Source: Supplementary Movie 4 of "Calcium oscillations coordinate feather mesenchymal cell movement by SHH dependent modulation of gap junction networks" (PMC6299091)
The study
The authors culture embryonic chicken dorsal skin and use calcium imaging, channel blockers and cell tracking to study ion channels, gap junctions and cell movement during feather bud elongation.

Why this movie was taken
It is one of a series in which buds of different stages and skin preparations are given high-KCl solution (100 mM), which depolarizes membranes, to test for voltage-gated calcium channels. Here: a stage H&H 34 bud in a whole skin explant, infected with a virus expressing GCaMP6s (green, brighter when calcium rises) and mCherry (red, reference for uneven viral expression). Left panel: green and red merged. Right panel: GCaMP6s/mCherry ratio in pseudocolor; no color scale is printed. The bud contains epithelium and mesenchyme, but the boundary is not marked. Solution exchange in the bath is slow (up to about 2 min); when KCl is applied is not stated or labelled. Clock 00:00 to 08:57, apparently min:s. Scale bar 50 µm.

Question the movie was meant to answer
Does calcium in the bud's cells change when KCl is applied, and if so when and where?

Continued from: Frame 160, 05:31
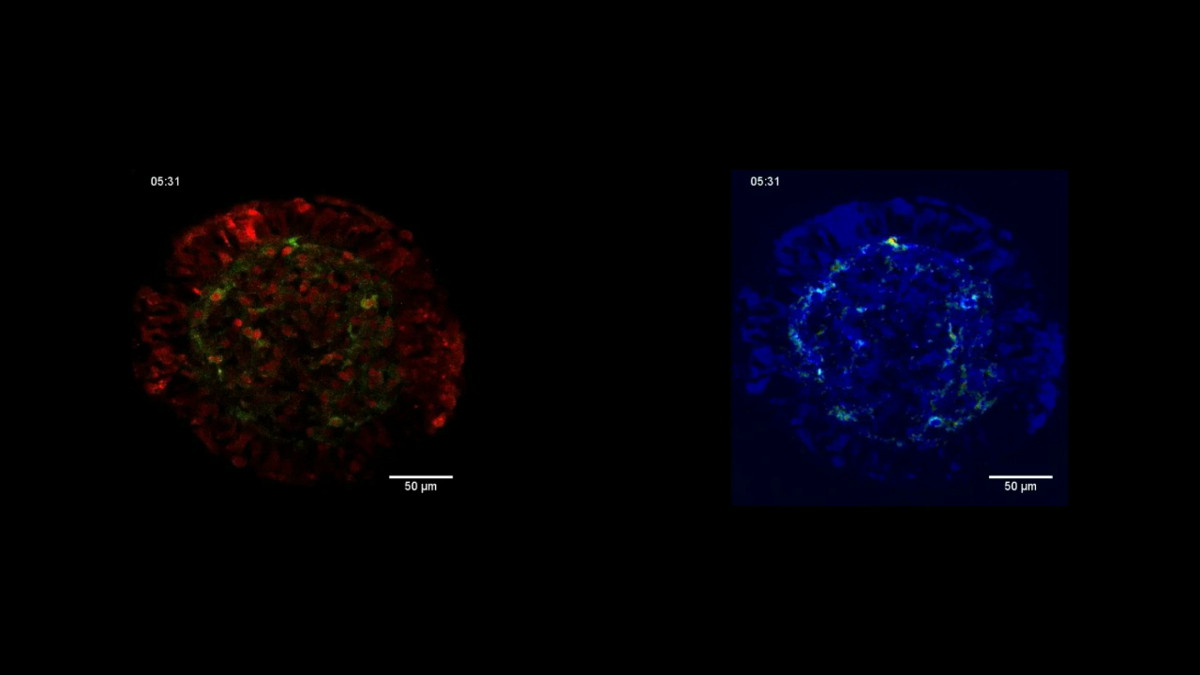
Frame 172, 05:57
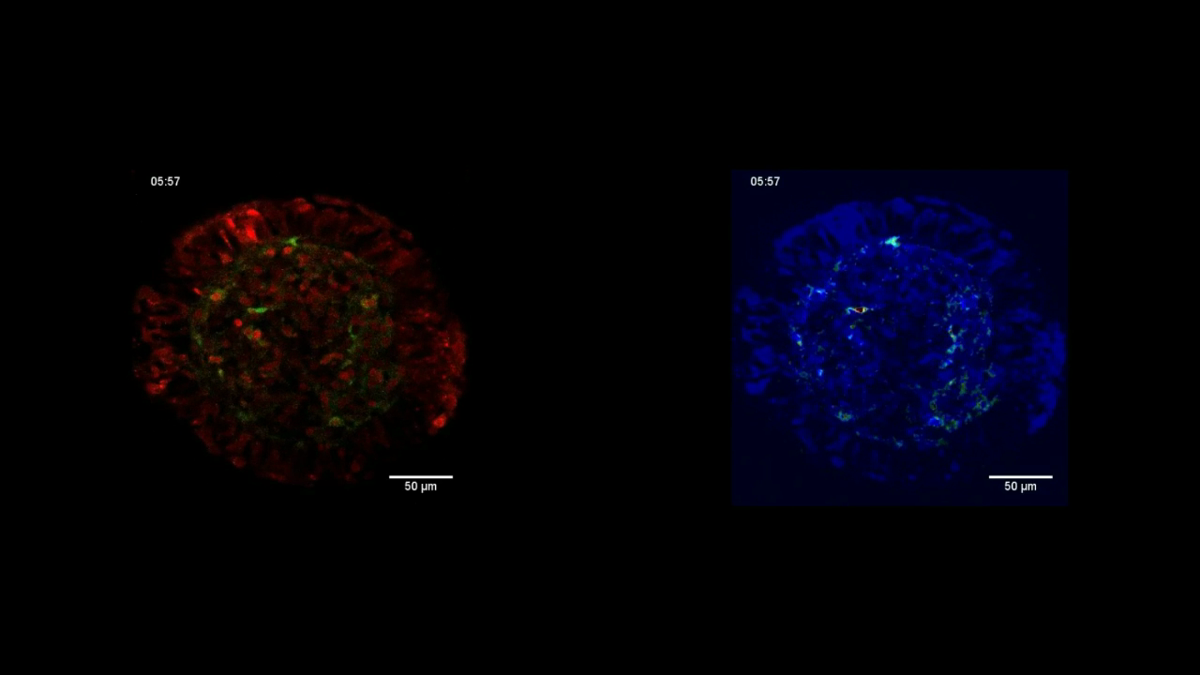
The core keeps clearing calcium, though its mean GCaMP6s/mCherry ratio is still about 2.3 times its start inside and 2.8 times at the border, and strong single-cell firing resumes on top of the decline. The slender cell deep in the core that was active around 04:15, weaker through 05:41, jumps to the highest ratio in the field by about 05:47, its GCaMP6s doubling within seconds, and is still high at 05:57. So sudden a rise suggests channel opening or ER release, unlike the slow collective climb, and it shows that a cell which took part in the shared response can also fire alone. Its shape fits a mesenchymal cell. Its neighbours do not follow, so any coupling is not visibly relaying this signal. It fires while the shared response is fading, which makes spontaneous activity more likely than fresh KCl, but calcium has not yet recovered, so residual depolarization could still be bringing it to threshold.

Recovery is uneven along the border: one side thins to a few spots while the opposite side keeps a speckled patch, perhaps because of uneven washout or slower local clearance. The long-active perinuclear responder fades further after 05:41; the site beside the rim stays active, and the rim itself stays low.

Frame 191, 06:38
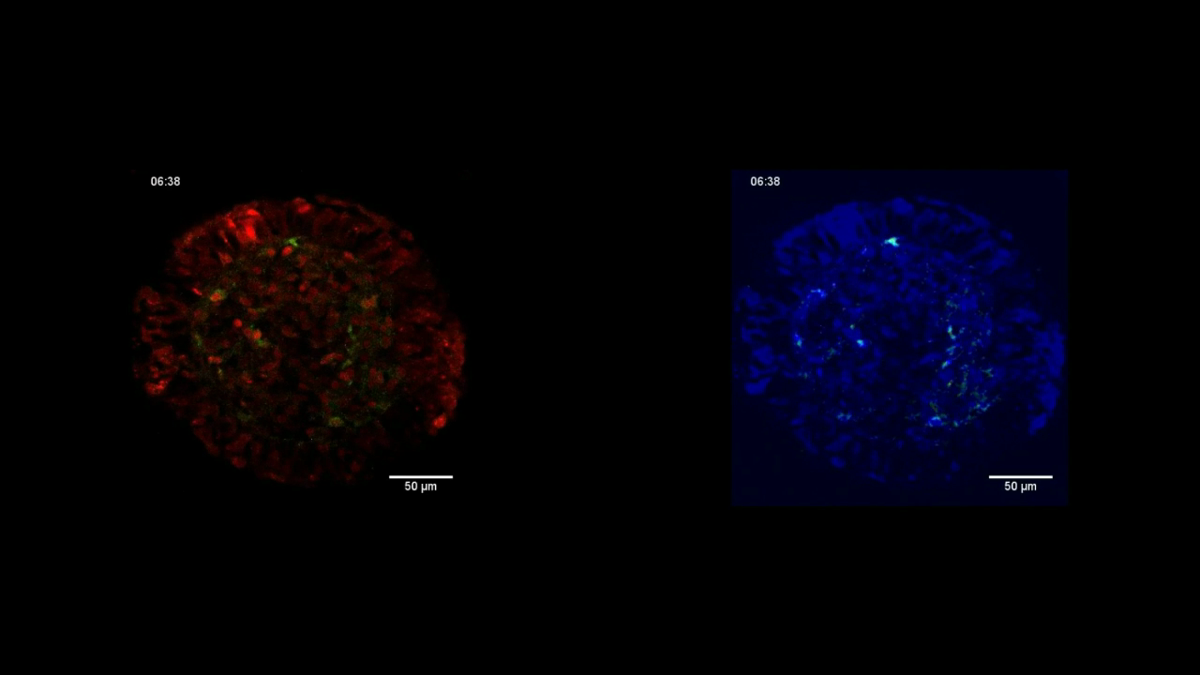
The core keeps clearing calcium, and the slender deep cell completes its own transient. The mean GCaMP6s/mCherry ratio falls to about 1.7 times its start in the deep core and 2.2 times at the border by 06:38, so the deep core has lost some two thirds of its rise and the border about half. The slender cell holds a high ratio through 06:09, weakens by 06:16, is nearly clear by 06:25 and has rejoined its surroundings by 06:38, with GCaMP6s dimming to match. Its course of about 40 seconds has the same fast rise and slower fall as the events seen before KCl could have acted, but lasts about twice as long, perhaps because cells are still partly depolarized or their pumps are still loaded. A small site close by is brighter at 06:31 and 06:38, but both it and other weak spots there were already flickering during the burst, so this does not show relay.

Along the border, activity thins on both sides, most slowly in the speckled patch. More than two minutes after the label disappeared, bath exchange should be largely complete, so this continued decline fits repolarization, though inactivation or store depletion could still contribute. The site beside the rim comes down only slowly and stays about four times its starting ratio, so that cell is probably admitting more calcium or clearing it less well than most. The rim remains low.

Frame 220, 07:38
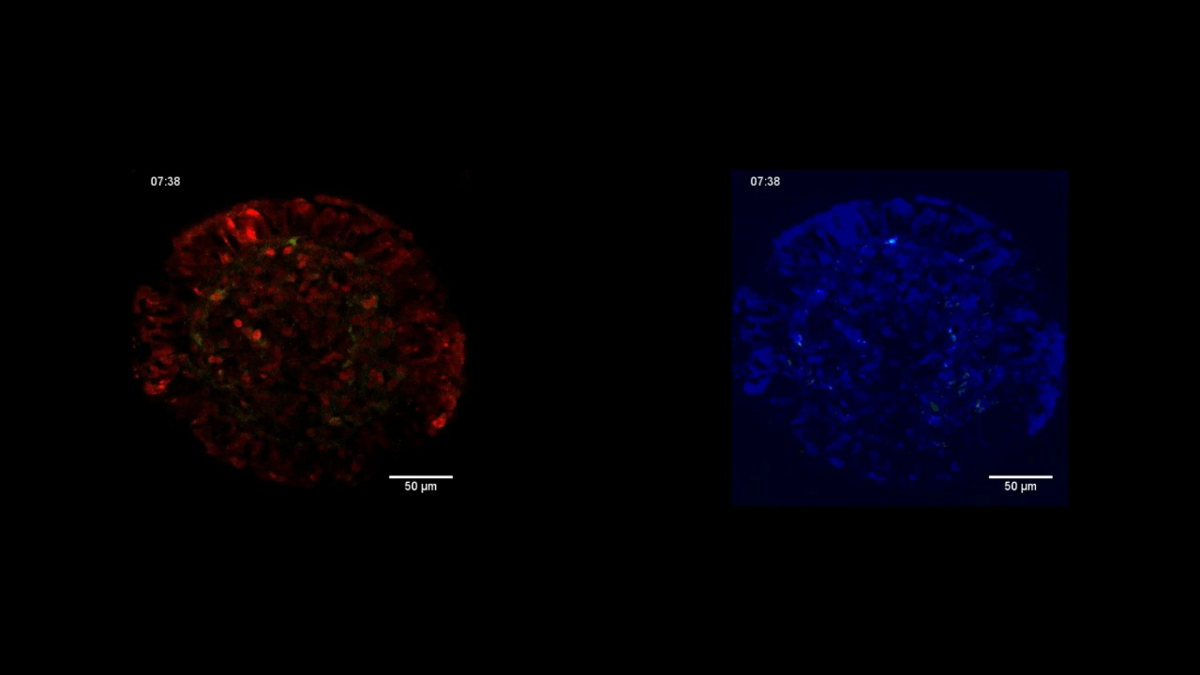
The deep core is nearly back to its starting calcium, while the border still has some way to go. By 07:38 the mean GCaMP6s/mCherry ratio is about 1.3 times its start in the deep core, 1.4 in the middle core and 1.8 at the border, where roughly a third of the rise remains. The speckled patch thins to a few weak spots, with GCaMP6s dimming too. The site beside the rim stays high until about 06:50, then dims and remains weaker, still about three times its start, so it shares the recovery but lags it.

Brief single-cell firing is frequent during this recovery. A cell or small cluster in the outer core rises within about three seconds by 06:47, stays active through 07:06 and is clear by 07:19. A border site on the same side brightens around 06:47 to 06:57, then declines. The slender deep cell fires once more, weakly, at about 07:03 to 07:06, so it too repeats. The quiet cells between these sites give no sign of relay.

More than three minutes after the label disappeared, this continuing recovery fits washout and repolarization, with inactivation or store depletion still possible. The new transients show that at least some cells can still raise calcium while the shared response fades.

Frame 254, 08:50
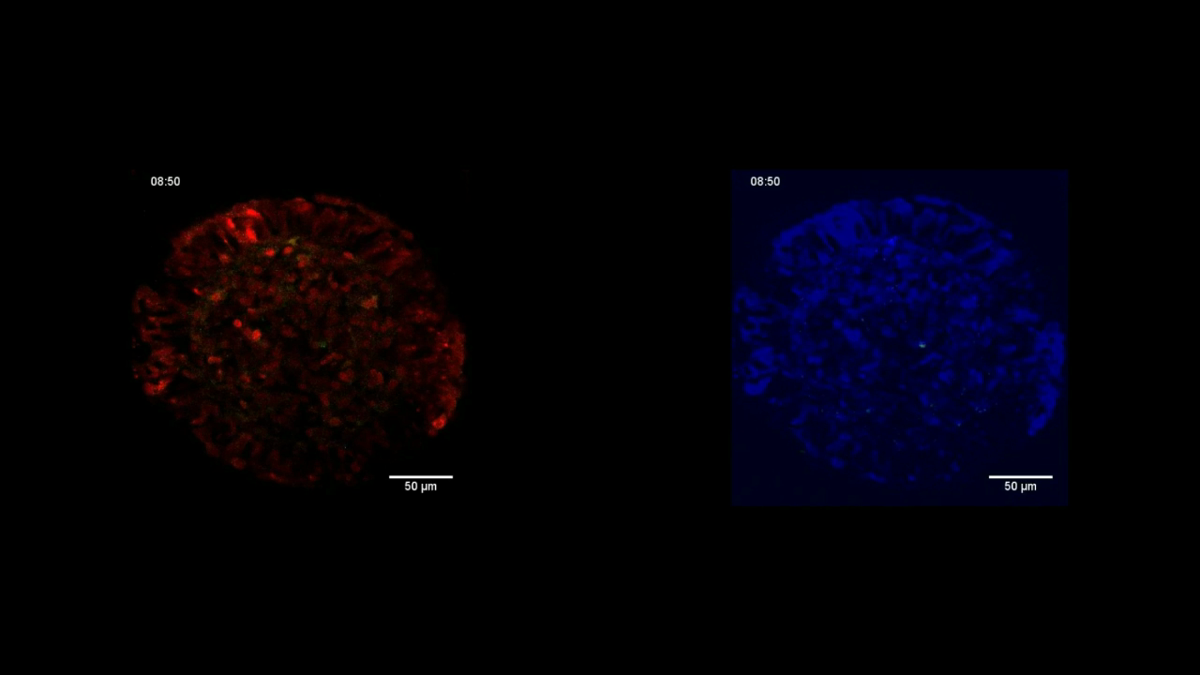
The deep core has recovered, and the border is close behind: by 08:50 the mean GCaMP6s/mCherry ratio is within 10–20% of its start in the deep and middle core but still about 1.4 times its start at the border. The speckled border patch shrinks steadily and, although its spots are nearly gone by 08:25, it keeps a faint diffuse excess. The cell beside the rim weakens at 08:00, partly rebounds at 08:12 and looks quiet by 08:38, yet its ratio is still about twice its starting value, so its pumps have not quite caught up.

Isolated cells still fire. One just inward of that site brightens around its edges from about 08:28, peaks near 08:35 to 08:38 with GCaMP6s brightening to match, and is fading by 08:50, when a separate deep-core site lights up. These resemble the events before KCl could have acted, so they are probably spontaneous, and nothing visibly links them.

Overall, the core's rise of about threefold, beginning some 35 seconds after the KCl label came on and turning down after a comparable delay once it went off, fits depolarization-driven entry in a responsive, probably mesenchymal, population. Timing alone cannot prove voltage-gated channels. The rim never joins the shared rise. Two of its cells flashed early on, so at least some carry a working sensor; most may lack the channels, or enough sensor to show a small response.

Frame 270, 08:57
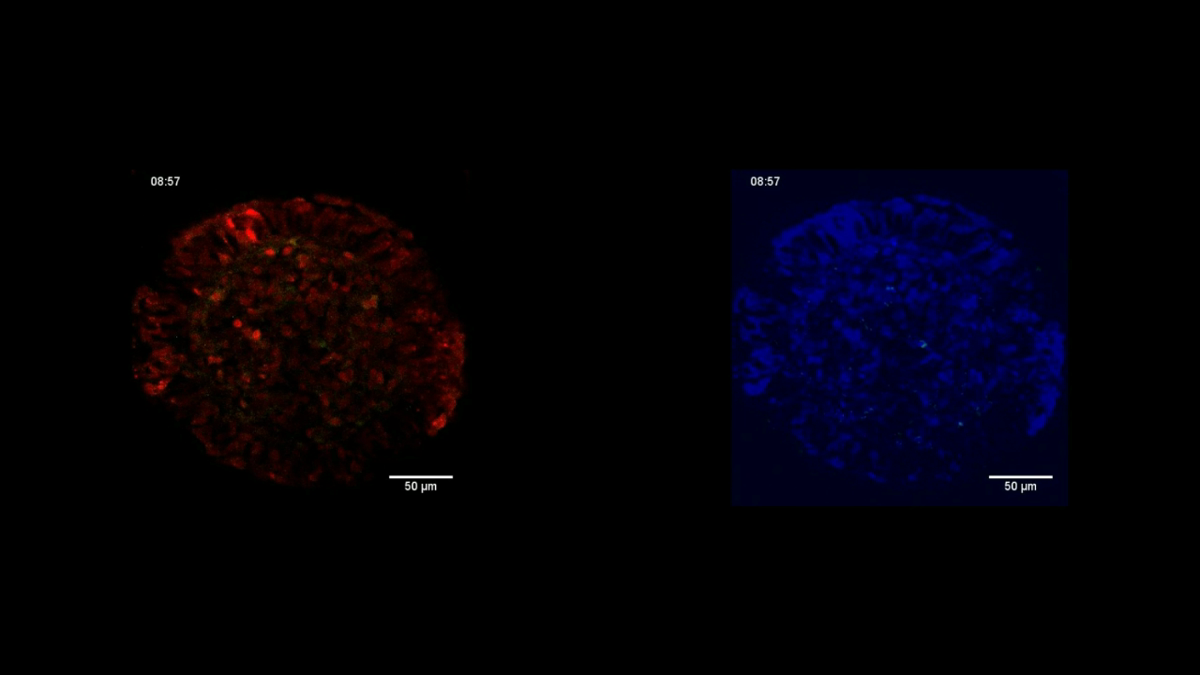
The interior of the core stays at its recovered baseline and the border slightly above it, with sparse single-cell activity and no second collective rise. The deep-core site that lit up by 08:50 is still active at 08:57, with faint GCaMP6s to match, and its signal now curves partly around a dark centre, probably cytoplasm beside a nucleus. Calcium entry or ER release there has therefore lasted at least about seven seconds. A pair of weak spots appears toward the border and a distant small site brightens, but both are faint enough that low mCherry could exaggerate them. The quiet cells between these sites give no sign of relay.

The clock stops at 08:57 on a held image, so how these last signals end is unknown. Continued firing nearly five minutes after the KCl label disappeared supports a spontaneous origin, separate from the slow, reversible rise. The rim, probably epithelium, remains low.

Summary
A feather bud's mesenchymal core lies inside an epithelial sheet. Its cells keep cytosolic calcium low by pumping, so brief channel opening or ER release raises GCaMP6s sharply. High KCl should depolarize them and open any voltage-gated calcium channels.

From 00:18 isolated core cells fired and recovered within seconds to tens of seconds. The KCl label was on from 01:00 to 04:00. From about 01:35 the whole core brightened together, reaching about 1.5–1.8 times its starting GCaMP6s/mCherry ratio by 02:15. It then held a shelf until about 03:30 and climbed again to a peak of about 3–3.5 times between 04:50 and 05:05. The border led slightly and rose highest. Deep cells recovered first, half-way by about 05:45 against about 06:25 at the border; by 08:50 the interior was near its start, and the border still about 1.4 times it. Single cells fired throughout. The radially elongated rim cells, probably epithelium, never joined the shared rise, although two flashed briefly at 01:47 and 02:00. No travelling wave appeared.

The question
Yes. Calcium rises across nearly the whole core, starting some 35 seconds after the KCl label and peaking near 04:50–05:05, strongest near the border; the rim as a population does not change. The delay at onset and the delay before the fall are both about 35 to 60 seconds, as slow bath exchange would predict, so the peak after the label went off is not surprising. This fits depolarization opening voltage-gated channels in a responsive, probably mesenchymal, population. This movie alone has no vehicle control or blocker, and spontaneous firing overlies the response. In companion explant movies one stage later, KCl drives a larger, reversible rise in the core, and with nifedipine the response is much smaller, which supports L-type channels in such buds without testing this one.

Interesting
1. Core cells fire before KCl can have acted (00:18–00:56) and after recovery (08:28–08:57), and some repeat: a teardrop-shaped cell fires at 01:37 and 03:28, a slender one at 05:47 and 07:03. They may have intrinsic calcium activity; in other work, bud mesenchyme shows sporadic, random calcium signals before elongation and synchronized ones later [PMC8214094]. I am confident of the events, but not of their source. Long recordings without KCl, with removal of external calcium or emptying of ER stores, would separate entry from release.

2. Border cells rise slightly earlier, reach higher levels and recover later than deep cells, with one side still speckled at 06:38. They may have more channels or slower clearance, perhaps from signals near the epithelium. I am fairly sure of the pattern, but not the cause. A dye in the bath would track exchange, and channel in situ hybridization or calcium-clearance measurements would test the cells.

3. The rim stays low although many of its cells carry mCherry, which this virus encodes together with GCaMP6s, and two of them flashed. A dead sensor is therefore an unlikely explanation everywhere; most rim cells may lack the channels. My confidence in a true difference is moderate to good. Ionophore would test the sensor, epithelial markers the identity, and KCl on isolated epithelium the response.

